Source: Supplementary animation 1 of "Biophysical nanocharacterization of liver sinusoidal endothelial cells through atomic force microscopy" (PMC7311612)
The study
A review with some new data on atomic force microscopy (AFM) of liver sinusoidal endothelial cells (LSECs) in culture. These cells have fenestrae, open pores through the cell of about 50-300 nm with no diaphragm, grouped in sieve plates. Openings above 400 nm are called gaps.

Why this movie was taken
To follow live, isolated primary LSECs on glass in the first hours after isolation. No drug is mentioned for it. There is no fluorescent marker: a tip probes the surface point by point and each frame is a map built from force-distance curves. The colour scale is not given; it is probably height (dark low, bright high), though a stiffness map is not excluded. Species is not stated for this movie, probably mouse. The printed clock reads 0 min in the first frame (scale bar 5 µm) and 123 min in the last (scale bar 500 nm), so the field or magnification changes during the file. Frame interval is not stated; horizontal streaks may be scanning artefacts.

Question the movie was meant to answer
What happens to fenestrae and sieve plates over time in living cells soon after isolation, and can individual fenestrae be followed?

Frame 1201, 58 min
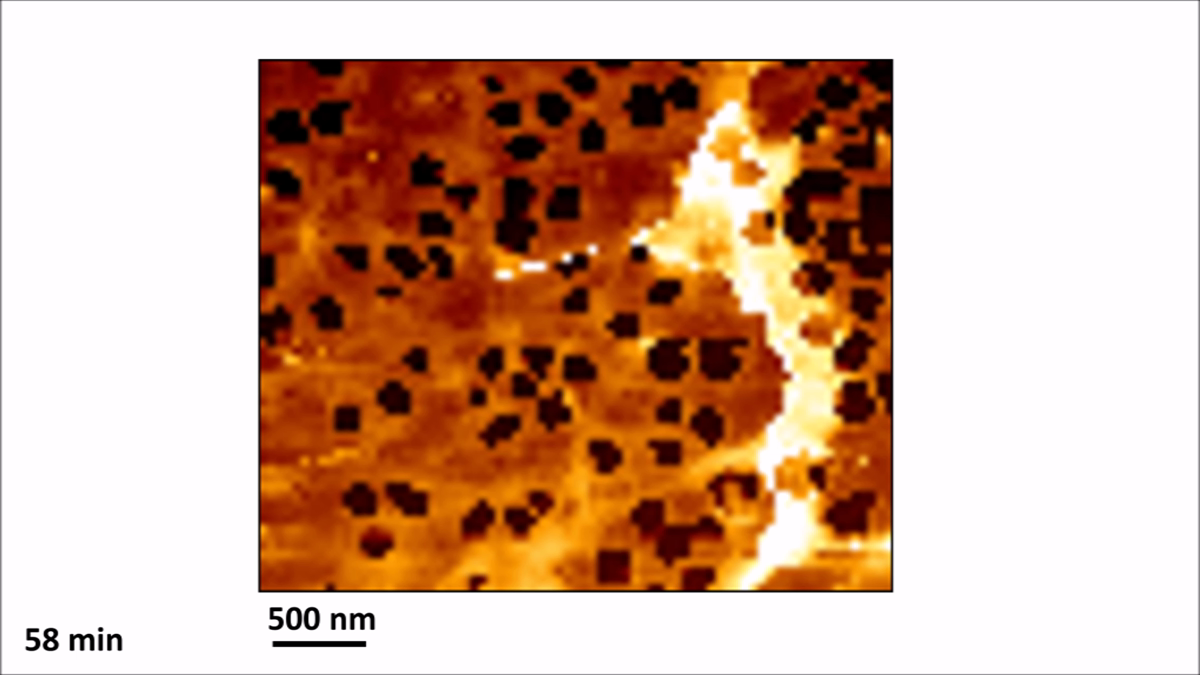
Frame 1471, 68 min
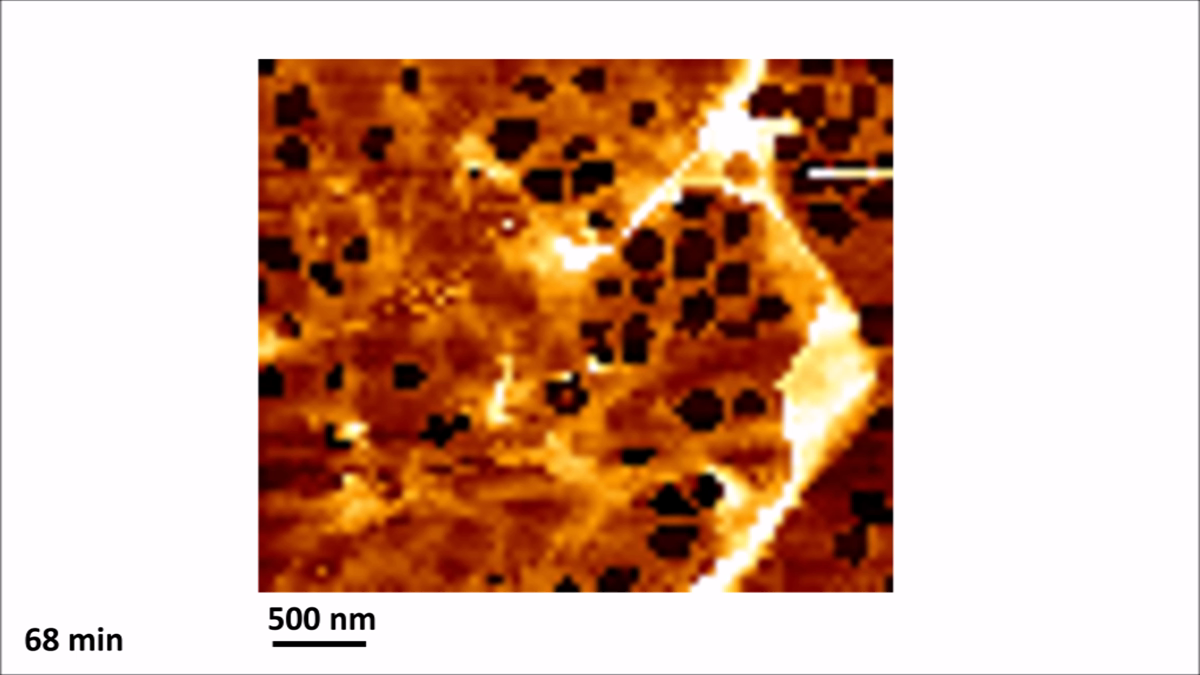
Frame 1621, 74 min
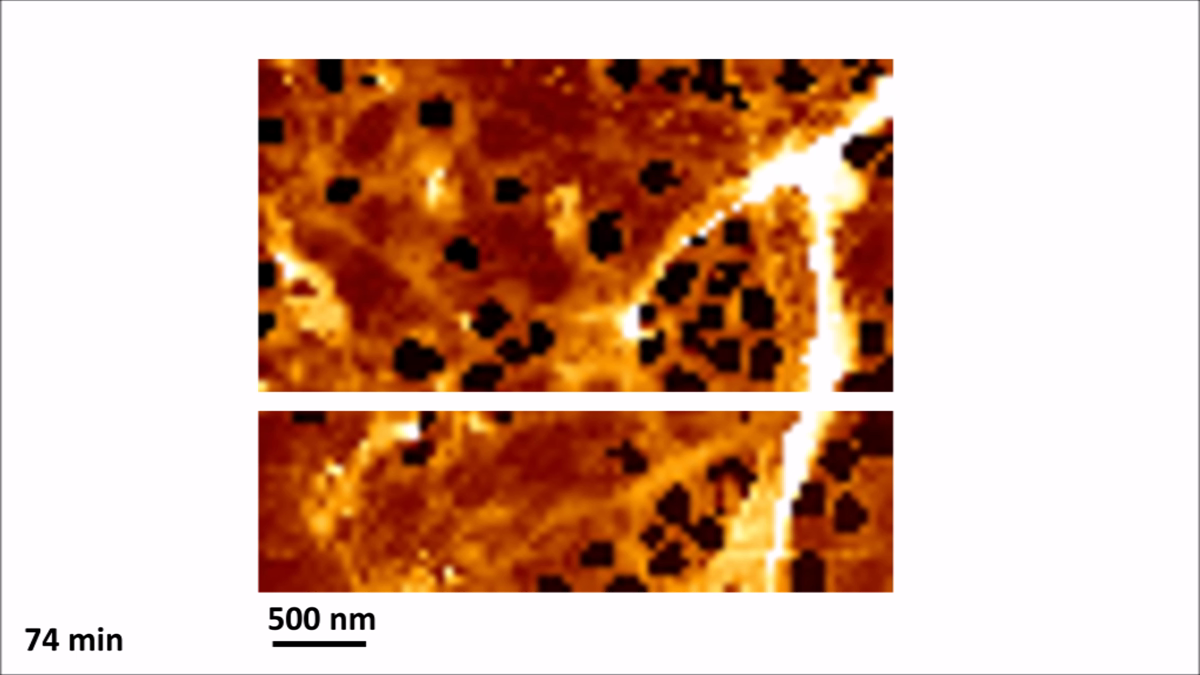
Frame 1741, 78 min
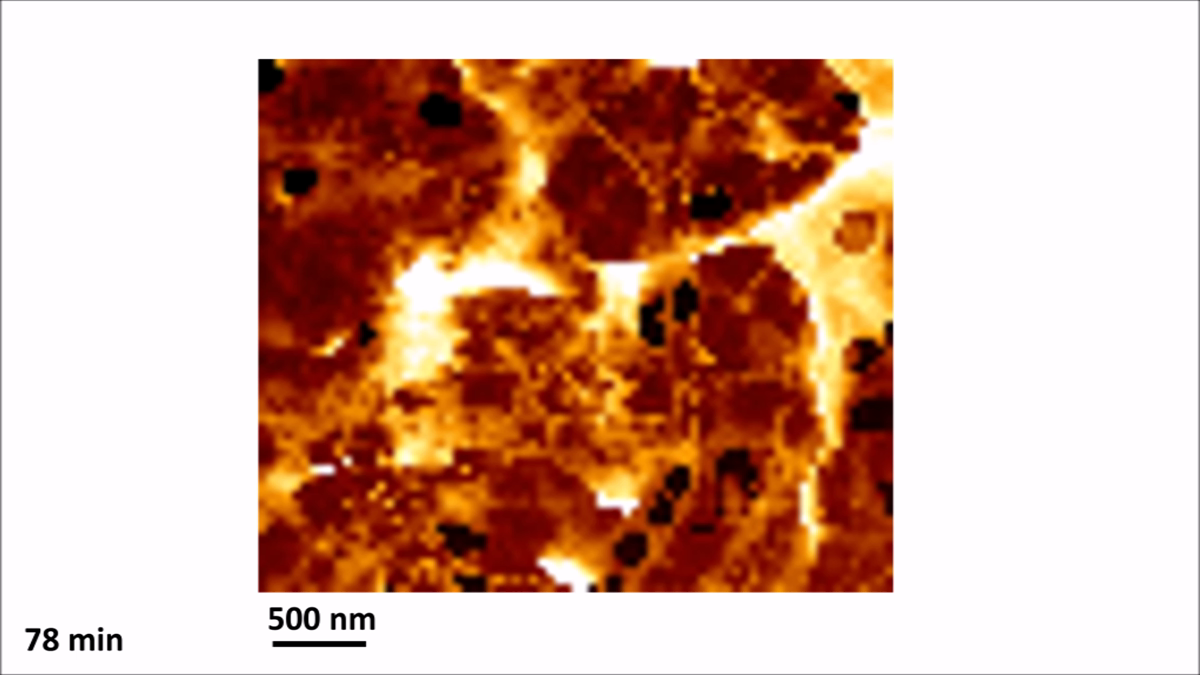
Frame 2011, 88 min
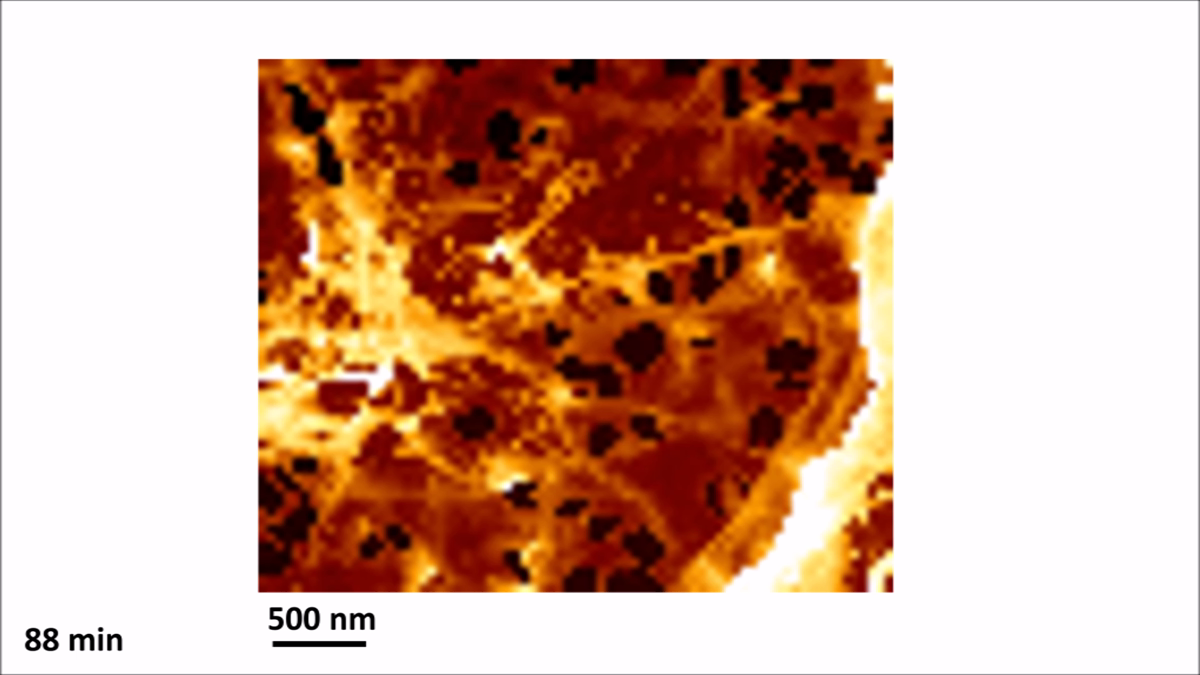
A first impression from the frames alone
A lost sieve plate is replaced partly by a low, smooth basin, not only by raised cytoplasm. Seen: a compact plate fills the angle between strand and cord at 74-76 min. At 78 min much of that angle is a smooth, dark but not black basin bounded by the strand and flap, with two pores left at its edge; similar basins lie above the strand. If the map is height, folds covering this plate should have raised the surface. Inference: pores here may have closed into very thin continuous cytoplasm, leaving a membrane-sealed plate, which would weaken the fold explanation given in the notes. Lateral movement of the plate is still possible.

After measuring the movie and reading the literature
Lost pores leave a low patch, site uncertain
In one live liver endothelial cell a cluster of pores shrank over about three minutes and a low, smooth, pore-free patch appeared in the same corner, but two ways of lining up the scans disagree on whether the patch lies where the pores had been or beside them.

What cannot be shown comes first. The movie has no height scale, stiffness or contact-point data, so whether pores sealed into very thin membrane is untested. This is one event in one cell. A registration test added at the end also went against my first reading.

Liver sinusoidal endothelial cells carry open pores grouped in sieve plates. At 74-76 min a dense plate fills the angle between a bright strand and a bright cord; at 78 min much of it is smooth and dark, with two pores left. The first reader proposed that pores had closed into thin membrane, weakening an explanation by folding.

The low patch is real. On the same scan lines the remaining pores read 0.03 on the display scale and the patch 0.23, so it is not a hole. Pores are black here but bright in the group's stiffness maps, so this is probably topography. The loss is stepwise: porosity in a box tied to the corner falls 0.33, 0.36, 0.26, 0.21, 0.12 over five scans, and the finding skips the fourth.

Where the patch lies is contested. Aligned on the strand-cord corner, only 9-23% of its footprint had been pore at 74-77 min, which would place it beside the plate. Aligned on the cord's edge, 24-37% had been pore, like the plate itself. The distance from cord to nearest pore doubled from 413 to 825 nm between 77 and 78 min. So probably part of the patch is former plate and part a strip that was already pore-free at 75-77 min.

Its darkness is ordinary. The commonest non-pore level fell from 0.36 to 0.22 across the map, and patches at least as large occur in 20 to 47 of 47 earlier scans, depending on threshold.

The general point is stronger than the example. Sites of lost pores ended in the highest quarter of the surface less often than displaced controls in 38 of 38 scan pairs before 68 min, and in 30 of 33 pairs of the 48 h movie. Pores sliding within flat cytoplasm would give the same result, so this argues against routine covering by raised material, not for closure. After 77 min the same test is uninformative.

The source paper says pores close, re-open and move too fast to follow here; no figure shows this event. Sealed plate-like areas, membrane-filled rings and plates closing in the first hours are reported. At most this is a further case of known plate closure; calibrated maps of these five scans would decide.

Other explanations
(1) Pores sealed in place over most of the basin, leaving very thin membrane (the reader's view): about 20%. For: cord alignment, pore-free zone doubling. Against: corner alignment; thinness untestable; equals field background. (2) The basin is wholly the earlier strip, merely darker: about 10%. For: strip porosity 0.00 at 75-77 min and corner alignment, map-wide darkening. Against: basin extends to 581 nm from the cord, strip about 413 nm. My first draft favoured this; the new test lowered it. (3) Plate slid aside: about 10%. For: two last pores lie left of the basin; migration is reported. Against: pore number in the field falls. (4) Fold or flap over this spot: about 5%; basin is low, though bright material stands nearby at 78 min and could cover other parts. (5) Open gap: rejected, 0.23 against 0.03 on the same rows.

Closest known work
Nearest: PMC11556108 (opened): areas resembling sieve plates with sealed membrane and no open pores in live LSECs of Mcpip1 knockout mice after cytochalasin B. Same: plate-like area, low, sealed. Differs: genotype, drug, no minute-scale loss of one plate in the passages read. PMC5554186 (opened): live AFM; rings filled with membranes; sieve plate height 40-50 nm; antimycin A closes pores within an hour. PMC11636152 (opened): closed fenestrae seen as invaginations, fixed cells. PMC8473804 (opened): whole sieve plates open and close in the first hours after isolation. PMC12781066 (opened): pores open, close and migrate, mean lifespan about 20 min. PMC7311612 (opened): source. Left as new: at most one untreated example, with minute timing, of a plate corner becoming a smooth patch.

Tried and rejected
My first conclusion, that the basin lies mostly beside the plate, rested on corner alignment and is withdrawn after cord-edge alignment. Open gap rejected by same-row comparison. Cord template matching too weak to decide. Pore-fate statistics after 77 min uninformative: alignment 0.12-0.26, retention 8-15% against 5-7% in control. First ESM 2 run discarded because its box included the white margin; rerun in checks. In a check the ESM 2 rank median of lost pores (0.28) is below control (0.49). Patch detection as a test of rarity: not rare. The index assumes an afmhot palette, colour residual about 8, so it gives order, not height. At 74 min the cord-side strip was 0.13 porous, not pore-free.

